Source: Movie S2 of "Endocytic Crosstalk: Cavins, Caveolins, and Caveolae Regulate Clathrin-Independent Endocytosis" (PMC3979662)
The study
The authors ask whether the proteins of caveolae (caveolins and cavins) influence a separate clathrin-independent uptake route, the CLIC/GEEC pathway, in cultured mammalian cells. They use the hyaluronan receptor CD44 as a cargo to follow that route.

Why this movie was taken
It is a test of a tool, the construct PA-CD44 (CD44 fused to mRFP and photoactivatable GFP), before its use in diffusion measurements. COS-7 cells, which lack surface CD44 of their own, transiently express it. Red (mRFP) shows the fusion protein whether or not it is photoactivated; green (PA-GFP) shows the fusion protein that has been photoactivated, in a selected region of the plasma membrane. Cyan is Dextran-647, a fluid-phase uptake marker present in the medium (2 mg/ml). Single merged panel, live confocal imaging at 37°C, one frame every 3.9 s for about 7 min (printed clock 0 to 425 s). Scale bar 5 µm according to the movie caption. The position of the activated region and the exact moment of activation are not stated.

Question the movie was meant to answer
What happens over time to CD44 photoactivated at the plasma membrane, and how does its distribution compare with that of the dextran?

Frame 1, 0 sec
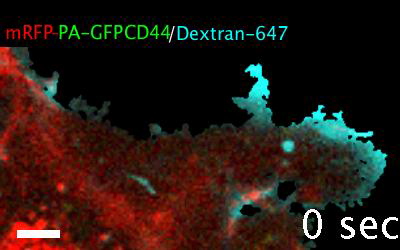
The system is the surface and early endocytic compartments of a COS-7 cell expressing CD44, a single-pass hyaluronan receptor. CD44 diffuses in the plasma membrane and, as known from other work, can enter through CLIC/GEEC carriers, clathrin-independent tubules that also take in a lot of fluid. The mRFP tag reports all of the fusion protein, PA-GFP only molecules that have been photoactivated, and dextran the extracellular fluid and any compartment that has enclosed it. Activating a membrane patch should therefore separate lateral spread of surface CD44 from its internalization with fluid.

At this point mRFP-CD44 covers the thin lamella and its protrusion, and is stronger in the thicker cell body, where bright puncta are probably secretory or endosomal pools. No distinct patch of PA-GFP stands out, so activation has probably not happened yet. The cell already holds fluid: a round dextran compartment about 1.4 µm across, large enough to be a macropinosome, and an elongated one a few micrometres long, which could be a tubular endosome or a membrane fold still open to the medium. The dextran-rich rim is probably medium around the thin edge rather than uptake, since the dextran-filled bath beyond it appears black and must have been masked out.

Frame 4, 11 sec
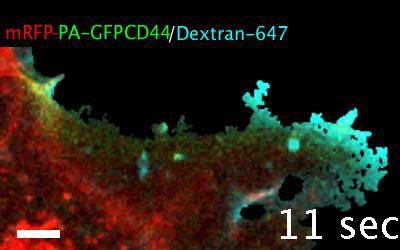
Between 3 and 7 s a band of CD44 along the cell's free margin was photoactivated: PA-GFP appears at once over about 3 µm of lamella depth, from the cell body to the protrusion, while the deeper cell stays mRFP-only. So sudden a change is conversion of CD44 already there, not delivery. PA-GFP is strongest beside the spike near the cell body, where mRFP-CD44 is also high, probably because membrane is folded there. The band's inner border barely moves by 11 s, so lateral spread is not yet resolvable.

Two compartments in the band carry both PA-GFP and dextran from 7 s. One is a knob projecting from the concave margin; it already held dextran and mRFP-CD44 before the pulse, so it is probably a ruffle fold or a forming macropinosome whose CD44 was lit in place. The other is a small punctum about 2 µm beneath the margin. No dextran was visible there at 3 s, so it formed, moved in or came into focus within one frame; it could be a fresh carrier or an older endosome lit by the same pulse.

The large round dextran compartment shows no clear PA-GFP rim. The elongated one shortens, turns and shifts about 2 µm toward the edge, which favours a mobile tubule, though a moving fold remains possible.

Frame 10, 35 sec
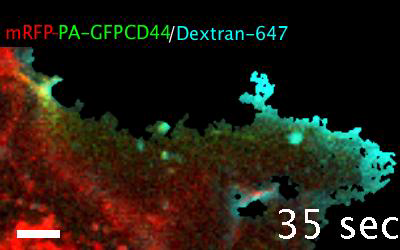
The dextran-filled endocytic compartments are now clearly remodelling, while photoactivated CD44 remains mostly a band along the cell margin, its inner border perhaps slightly softer. The elongated dextran compartment stretches to about 3.5 µm by 15 s, then rounds into a punctum by 23 s, nearer the margin. This strengthens the case for a tubule, probably pulled by a motor and then released, though a collapsing fold would look similar.

The small punctum carrying PA-GFP and dextran draws out into a roughly 2 µm tubule by 27 s, with PA-GFP stronger at one end, and by 35 s is compact again with a faint dextran tail. Such mobility favours an endosome over a fixed fold, but not necessarily one formed after activation. The knob at the margin stays put and keeps its PA-GFP and dextran side by side, as expected if CD44-rich membrane wraps a pocket of fluid still at the cell surface. The large round compartment persists without a clear PA-GFP rim.

At the protrusion, the dextran haze swells to about 23 s and then recedes. It rises as mRFP-CD44 dims across the lamella, so it probably reports the focal plane drifting into the medium rather than the lamella spreading.

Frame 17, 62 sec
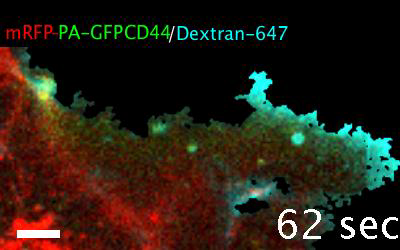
CD44-bearing endosomes are now travelling through the lamella, the strongest sign so far that some photoactivated CD44 is inside the cell. The small punctum carrying PA-GFP and dextran nearly stays put until 46 s, moves about 3 µm toward the protrusion by 54 s, then stops. By 54 s a smaller PA-GFP punctum lies ahead of it and runs on roughly 5 µm in 8 s, a speed that suggests microtubule motors. It shows little dextran, so it may be a bud that split off with membrane but little fluid, or a separate carrier; no split is visible. Whether either formed after activation remains open.

The marginal knob, rich in PA-GFP and dextran, still projects from the cell edge at 58 s while ruffles grow up beside it; at 62 s it blurs, so it may be starting to fold in.

Surface PA-GFP reaches deeper, its half-maximum moving from about 3 to 3.5–4 µm beneath the margin, consistent with lateral diffusion, while the margin remains richest. Near the cell body the spike has become a rounded lobe containing PA-GFP and dextran, probably a folding ruffle. The large dextran compartment hardly moves and shows no convincing PA-GFP rim.

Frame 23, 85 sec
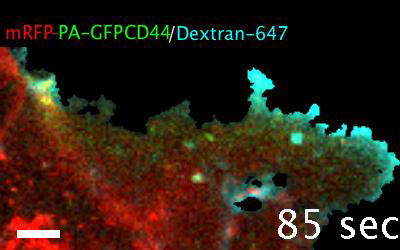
The cell draws the CD44-rich knob in from its margin, the strongest case so far for uptake of photoactivated CD44 together with fluid. The knob had held its place at the edge since before activation; at 62 s it is blurred beneath a growing ruffle, and by 66 s it is a bright, compact punctum about 1.5 µm deeper, with no knob left behind. It then runs inward, covering about 3 µm between 70 and 74 s and about 2 µm more by 78 s, and stops roughly 7 µm from where the knob stood, still carrying both signals. That speed, near 0.8 µm/s, and direction suggest dynein on microtubules. Its size and ruffle origin favour a small macropinosome-like carrier, though a CLIC/GEEC carrier is not excluded. The pinching-off itself is not resolved, so it may have been sealed earlier. The punctum passes close to the earlier double-labelled one, but is larger and brighter and both stay distinguishable, so a swap of identities is unlikely.

The earlier punctum mostly stays put and dims. The smaller PA-GFP carrier reverses about 2.5 µm and fades by 78 s, perhaps leaving focus; at 85 s a small PA-GFP punctum lies about 4 µm nearer the cell body, possibly the same carrier. The large dextran compartment still lacks a clear PA-GFP rim, and most PA-GFP remains spread over the lamella surface.

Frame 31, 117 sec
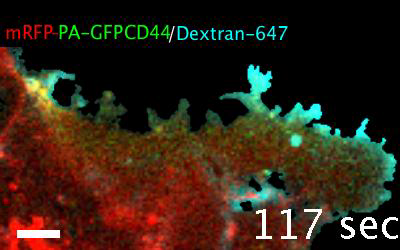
One CD44 endosome vanishes while another, probably the earlier stalled punctum, breaks into a run, so internalized CD44 remains a small, mobile fraction. The bright punctum that had run inward shifts slightly and dims at 89 s, leaves only a trace at 93 s and is gone by 97 s. Because its dextran disappears with its PA-GFP, acid quenching of GFP alone is an unlikely explanation; movement out of the thin focal plane is more likely, although fusion or dispersal is possible. The small PA-GFP punctum moves about 2.5 µm toward the cell body by 89 s and is then lost.

The earlier double-labelled punctum keeps weak dextran at its stall until about 101 s. At 105 s it is gone, and a dextran-bearing spot lies about 2.5 µm toward the dextran-rich gap in the cell. It advances about 2 µm or more per frame, PA-GFP becoming clear in it by 113 s, and reaches the gap's rim at 117 s after some 6 µm. These even steps, near 0.5 µm/s, suggest motor transport of that punctum, although the bright one returning to focus would also be possible.

The large dextran compartment persists without a clear PA-GFP rim. Surface PA-GFP now grades more gently into the deeper lamella, consistent with continued lateral diffusion, while marginal ruffles and spikes keep remodelling.

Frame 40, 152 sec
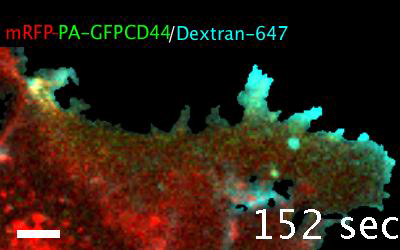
The cell still holds a small share of the photoactivated CD44 in a mobile compartment, while most stays spread over the surface. The PA-GFP punctum beside the dextran-rich gap moves about 2 µm along the lamella by 128 s, then eases back about 1 µm and nearly stalls. It is elongated and dextran-rich at 124 s, but otherwise compact with PA-GFP dominant. Persistence with brief runs and changing shape fits an early endosome alternating between motor transport and tethering. The fluctuating dextran could mean fluid leaving or a tubule tilting through focus, or nearby dextran overlapping it.

The large dextran compartment drifts less than 1 µm, without a clear PA-GFP rim or any visible fusion, so fluid and CD44 are not uniformly shared between compartments.

Surface PA-GFP keeps spreading inward: its half-maximum now lies about 4–5 µm beneath the margin, against 3 µm just after activation, as lateral diffusion would produce. Ruffles and spikes keep remodelling, and a CD44-bearing one near the cell body is lost at the end, probably by folding back or retracting; no new carrier appears beneath it.

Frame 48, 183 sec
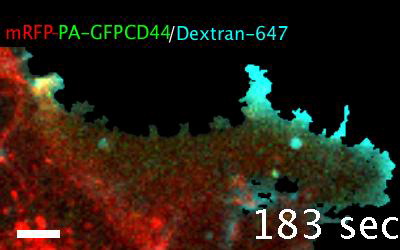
A second carrier holding fluid, and probably photoactivated CD44, joins the lamella, so CD44 and dextran again share a small compartment. It is first a faint streak at 156 s; by 159 s a punctum lies about 3 µm farther toward the protrusion, beneath the margin. PA-GFP is clearest there at 167 s; by 183 s the punctum is rounder, dextran-dominated and has moved less than 1 µm. Marginal ruffles were active nearby, so new uptake is plausible, but an older endosome coming into focus would look the same.

The PA-GFP punctum beside the gap is now nearly stationary, apart from a brief faint tail around 163–167 s, which strengthens the case for tethering. The large dextran compartment hardly moves and still lacks a clear PA-GFP rim.

The hooked ruffle near the cell body draws into a compact CD44-rich lobe, while the protrusion raises a thin, dextran-bordered spike about 3–4 µm long by 179 s, probably a filopodium or a ruffle seen edge-on. Most PA-GFP remains diffuse over the lamella and is still spreading slowly into its deeper part.

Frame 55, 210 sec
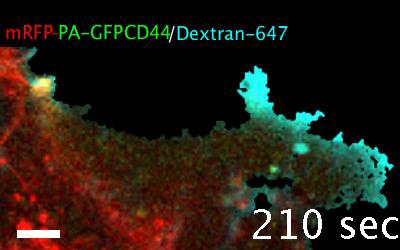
The second carrier stretches and then disappears from the lamella, so the fluid it held shows no sign of maturing into a larger compartment. The dextran-bearing punctum beneath the margin moves less than 1 µm by 195 s, draws into a thin streak about 1–2 µm long by 202 s, fades at 206 s and is gone by 210 s. Tubulation before transport out of focus would fit, as would fusion or dispersal; its PA-GFP is too weak to track.

The PA-GFP punctum beside the gap shifts only about 0.5 µm and stays bright, consistent with a tethered endosome. The large dextran compartment creeps about 1 µm inward and elongates slightly at the end, still without a clear PA-GFP rim.

The thin spike collapses between 187 and 191 s without visibly leaving a carrier, while a neighbouring ruffle repeatedly extends and retracts. Near the cell body, the CD44-rich lobe loses much of its dextran border, perhaps as its folds close up. Diffuse surface PA-GFP continues to even out between the margin and the deeper lamella, a change too slow to see frame by frame.

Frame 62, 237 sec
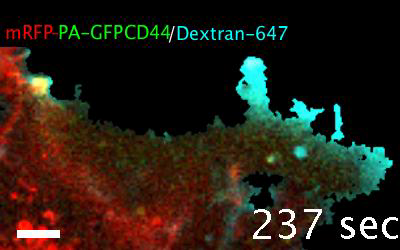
The cell still keeps its photoactivated CD44 endosome apart from the large fluid compartment, even though the two lie only about 3.5–4 µm apart. The PA-GFP punctum beside the gap jiggles by a few tenths of a micrometre until 234 s, then steps almost 1 µm toward the margin and looks paler by 237 s, with PA-GFP less dominant. Long stalls with a short step fit a tether that loosens occasionally or brief motor engagement. The paling could reflect added dextran, acidification quenching GFP, bleaching or a focus change, and one frame cannot decide.

A second CD44 compartment now stands out: a punctum with PA-GFP and mRFP but almost no dextran, faint since about 175 s, lies some 8 µm beneath the margin, well inside the activated band. It may be a carrier that delivered photoactivated CD44 inward and kept little fluid, although its arrival was not seen and some autofluorescence is possible.

The large dextran compartment shifts only about 0.5 µm, is round again, and shows neither a PA-GFP rim nor fusion.

The tall ruffle lengthens by about 1 µm, probably through actin assembly, and a thin spike beside it appears at 226 s, is gone by 230 s and reappears at 237 s. No double-labelled carrier appears beneath either. Surface PA-GFP continues its slow inward spread.

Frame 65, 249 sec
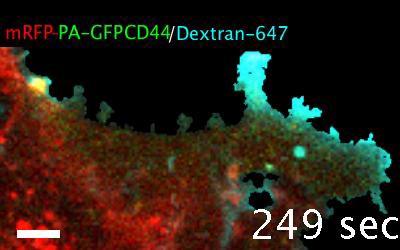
The cell appears to draw a small pocket of fluid in from its concave margin, the clearest dextran uptake candidate since the inward-running punctum. A dextran fleck at the edge at 237 s is followed by an elongated dextran compartment just beneath it at 241 s, which moves inward to about 3 µm from its start by 249 s, stretched to 1–2 µm and fainter. A tubular carrier moved by a motor or actin would fit, though the link to the edge fleck is inferred. PA-GFP is not distinguishable in it above the surface signal, so whether it carries CD44 is open.

The PA-GFP punctum regains its PA-GFP dominance by 241 s and returns about 1 µm toward the gap. Its paling was therefore transient, probably focus or overlapping dextran rather than bleaching or lasting acidification. The large dextran compartment stays still without a PA-GFP rim.

The thin spike collapses to a stub by 245 s with no carrier beneath, while another extends from the protrusion's opposite side.

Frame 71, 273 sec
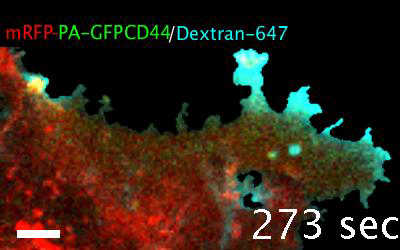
The endosome carrying photoactivated CD44 breaks from its stall and moves toward the large fluid compartment, but the two stay separate. The PA-GFP punctum creeps about 0.5 µm away from the gap, elongates at 261 s, steps roughly 1 µm by 265 s and then nearly stops. Its spacing from the large compartment falls from about 4 to 2.6 µm. Stretching before the step fits a motor pulling against a tether. The large compartment drifts about 0.7 µm and shows neither a lasting PA-GFP rim nor fusion.

The small dextran carrier beneath the concave margin shifts about 1 µm, fades from 257 s and is lost by 265 s, with no detectable PA-GFP. It probably left focus, although fusion or dispersal would fit, so its CD44 content remains unknown.

The tall ruffle narrows at its neck while its head broadens and gains CD44 signal, probably as membrane folds there; no carrier forms visibly beneath it. A thin spike reappears on the protrusion at 273 s. Diffuse surface PA-GFP now reaches half its marginal level about 5–7 µm beneath the margin, roughly twice the depth just after activation, as continuing diffusion predicts.

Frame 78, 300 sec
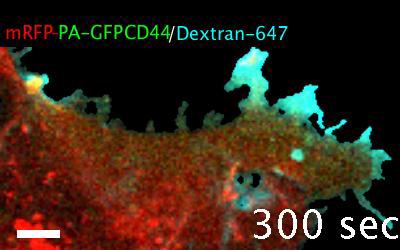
The cell loses track of its photoactivated CD44 endosome without visibly passing that CD44 to the large fluid compartment. The PA-GFP punctum is still bright at 276 s, paler by 280 s and gone from its place by 288 s, when about 3 µm still separated it from the large compartment at last sight. That compartment shifts less than 1 µm and gains no PA-GFP rim, so movement out of the thin focal plane is likelier than fusion with it; dispersal or fusion elsewhere remains possible.

From 292 s a pale streak with dextran and some PA-GFP grows clearer beside the gap, about 2 µm from the lost punctum, along an mRFP-CD44-rich patch. It could be the endosome returning as a tubule, but a membrane fold at the gap's rim fits equally well.

The tall ruffle's head curls sideways from 288 s, probably as actin remodels, without a visible carrier. A thin process, probably a filopodium, reaches 5–6 µm from the protrusion's opposite side, appearing short at 292 s as if it swung through focus. Diffuse surface PA-GFP keeps evening out: relative to mRFP-CD44, it has roughly halved at the margin since activation while rising in the deeper lamella.

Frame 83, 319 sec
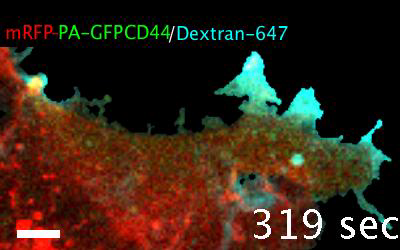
The cell keeps its fluid compartment and the remaining candidate CD44 carrier apart, while its margin reshapes without visibly releasing a new carrier. The pale, dextran-bearing streak beside the gap fades at 304 s, reappears about 1.5 µm toward the protrusion by 308 s, is compact at 315 s and barely visible at 319 s. Such displacement and change of shape slightly favour a mobile endosome over a fixed fold, but its PA-GFP is weak, so it cannot be confirmed as the lost CD44 punctum.

The large dextran compartment moves only about 0.6 µm. Its centre looks paler at the end, but this is no clear PA-GFP rim and no fusion is visible.

The tall ruffle's curled head spreads into an arrowhead, with a second barb from 308 s, probably through local actin assembly. The thin spike beside the neighbouring ruffle shrinks to a stub by 315 s, while one at the protrusion tip lengthens at 311 s, then fluctuates. Diffuse surface PA-GFP now has only a shallow gradient, its half-maximum about 6–7 µm beneath the margin, so further spread should be slow.

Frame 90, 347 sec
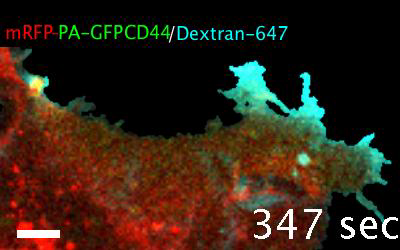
The cell's remaining candidate CD44 carrier now behaves more like a mobile endosome than a fold at the gap's rim. The faint dextran-bearing compartment moves about 1 µm toward the protrusion tip by 327 s as it stretches into a roughly 1.5 µm streak, is faint at 335 s, and is compact again by 343 s, with a little PA-GFP probably mixed in. Stretching followed by rounding fits a tubule under motor pull that then relaxes, although tilting through focus could contribute. It is probably not fusing with the large dextran compartment, since the two remain about 1.7–2 µm apart while the large one drifts roughly 0.7 µm the same way. That compartment stays pale without a distinct PA-GFP rim, so overlying surface CD44 may explain the paleness.

The tall ruffle's tip flattens while one barb lengthens to the base of its neighbour. The neighbour narrows into a spike about 3 µm long, probably as actin reorganizes; no new carrier appears beneath either. Diffuse surface PA-GFP is essentially unchanged.

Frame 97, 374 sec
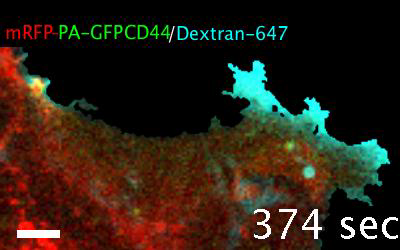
The cell's candidate CD44 carrier now makes apparent contact with the large fluid compartment, the closest approach to exchange so far, so my earlier reading that the two were probably not fusing is weakened. The small compartment stretches at 350 s and joins the large one as a roughly 1 µm dextran-bearing tail at 354–358 s. By 366 s the tail is gone and a small punctum lies on the opposite side, about 1.4 µm from the large compartment's centre, becoming a faint streak by 374 s. Transient fusion followed by tubule emission would fit, but so would a carrier sliding past; mixing of contents is not resolved. The large compartment shifts about 1.6 µm inward and stays round, without a clear PA-GFP rim.

A separate PA-GFP-dominant punctum appears by 366 s, nearly 4 µm away, and brightens in place. It could be the lost CD44 endosome returning to focus, a new carrier, or a product of that contact.

The neighbouring spike collapses between 358 and 366 s, then its stub branches; no carrier is seen leaving it. Diffuse surface PA-GFP is essentially unchanged.

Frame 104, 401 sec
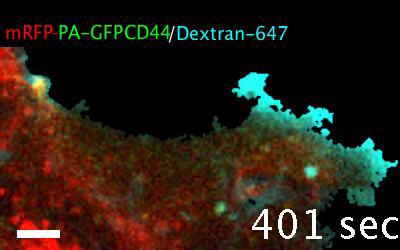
The cell shows a compartment sharing photoactivated CD44 and fluid again, but its sudden arrival argues against watching it form. At 401 s a roughly 1 µm punctum with PA-GFP and dextran appears on the cell-body side of the gap, with fainter dextran spots nearby. It was absent at 397 s and lies far from the margin. The surrounding mRFP-CD44 does not change in sharpness or brightness at that moment, so a shift of the whole focal plane is not evident; the endosome more likely moved into the plane, or arrived by fast transport.

The PA-GFP-dominant punctum barely moves, fades by 382 s and is lost by 389 s. The small dextran streak comes within about 1.5 µm of it at 378 s, then drifts back toward the gap, is compact at 393 s and gone by 401 s; no merger is visible. The large dextran compartment stays nearly still without a clear PA-GFP rim, so its earlier contact led to no visible CD44 transfer.

The tall ruffle loses barbs and shortens by about 1 µm, while its neighbour folds sideways from 389 s, probably as actin disassembles or contracts, with no carrier seen beneath. Diffuse surface PA-GFP remains predominant.

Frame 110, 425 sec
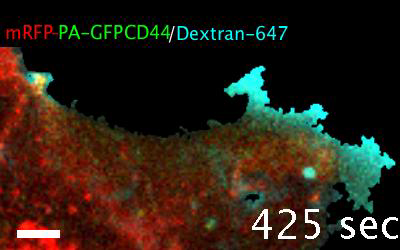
The cell carries its double-labelled endosome deeper, so photoactivated CD44 ends the movie partly in a mobile internal compartment. The punctum, PA-GFP-dominant with some dextran at 405 s, has moved about 2.5 µm inward from its first position by 409 s and then nearly stops. It is lost at 417 s and returns dimmer in almost the same place by 421 s. The inward run fits dynein transport followed by tethering; the brief loss favours drifting through focus over fusion. When and where it formed remains unseen. A second, smaller punctum with PA-GFP and dextran flashes up beneath the base of the tall ruffle at 405 s, then fades, perhaps crossing the focal plane.

The large dextran compartment stays still without a clear PA-GFP rim. An mRFP-CD44-rich punctum with little PA-GFP appears about 3 µm from it by 417–421 s, probably carrying mostly unactivated CD44. The tall ruffle lengthens slightly and regains a side barb, without visibly releasing a carrier.

Over seven minutes, most PA-GFP-CD44 has stayed on the surface but not in place: its half-maximum depth has at least doubled, from about 3 to 6–8 µm, the mark of lateral diffusion. A minority occupied small moving compartments, some containing dextran. This supports internalization with fluid, but does not identify CLIC/GEEC as the route.

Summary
This COS-7 cell holds CD44 mainly in its plasma membrane, where it can diffuse sideways or enter endosomes that also enclose medium. Between 3 and 7 s, CD44 along the free margin was photoactivated. Most PA-GFP stayed on the lamella surface and spread inward throughout: its half-maximum depth grew from about 3 µm to 4–5 µm by 152 s and 6–8 µm by the end, slowing late, while PA-GFP relative to mRFP halved at the margin and rose in the deeper cell, as lateral diffusion predicts. A minority occupied small, mobile compartments. In the best uptake event, a dextran-holding knob at the margin, present before activation and lit by the pulse, drew in at 62–66 s and ran inward until 78 s carrying PA-GFP and dextran; it was lost by 97 s. Another double-labelled punctum, inside the band from 7 s, probably ran to the gap at 101–117 s and then alternated stalls with short steps until its loss by 288 s. A nearly dextran-free CD44 punctum stood about 8 µm beneath the margin from about 175 s, and a double-labelled one appeared at 401 s and moved deeper by 409 s. A large, probably macropinocytic dextran compartment persisted without a clear PA-GFP rim, despite apparent contact with a small carrier at 354–358 s. Ruffles and spikes kept remodelling.

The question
The movie answers partly. Photoactivated CD44 does two things: most diffuses through the surface, and some appears in small moving compartments, several also containing dextran (66–85 s and 401–425 s most clearly). Uptake with fluid is therefore supported. The overlap is incomplete: the large dextran compartment lacks a clear PA-GFP rim at 85, 237, 319 and 425 s, the long-lived punctum was usually PA-GFP-dominant (237 s), and the deep punctum held almost no dextran. In the companion CD44-GFP movie, about half of the clear dextran puncta carried CD44, against few by chance, which agrees. Pinching-off was never resolved, some compartments predate activation or were lit by the same pulse, and surface folds beside dextran-filled medium can mimic co-uptake. The surface spread fits a diffusion coefficient near 0.05 µm²/s, a rough figure from display intensities that also vary with focus. The movie neither identifies CLIC/GEEC as the route nor measures an uptake rate.

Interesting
First, the large dextran compartment gained no visible CD44 in seven minutes. It may be a macropinosome that exchanges little with CD44 carriers, or one whose thin CD44 membrane is undetectable beside bright fluid. Confidence is moderate. Rab5, Rab7 and SNX markers, with three-dimensional imaging and a dextran pulse-chase, would test this.

Second, CD44 carriers switch between runs of several micrometres within a few frames and stalls lasting tens of seconds. Motors alternating with tethers would fit. Confidence is high for the motion, low for its cause. Faster volumetric tracking with labelled microtubules, plus nocodazole or dynein inhibition, would help.

Third, the folded lobe near the cell body stays rich in mRFP-CD44 and PA-GFP from 85 to 425 s while surrounding PA-GFP spreads. Stacked membrane could explain this, or CD44 held by the cytoskeleton; in endothelial cells CD44 spends much of its time tethered to it (PMC7548125). Confidence is high for persistence, low for anchoring. A membrane-dye ratio, FRAP and an ERM-binding CD44 mutant would separate these.

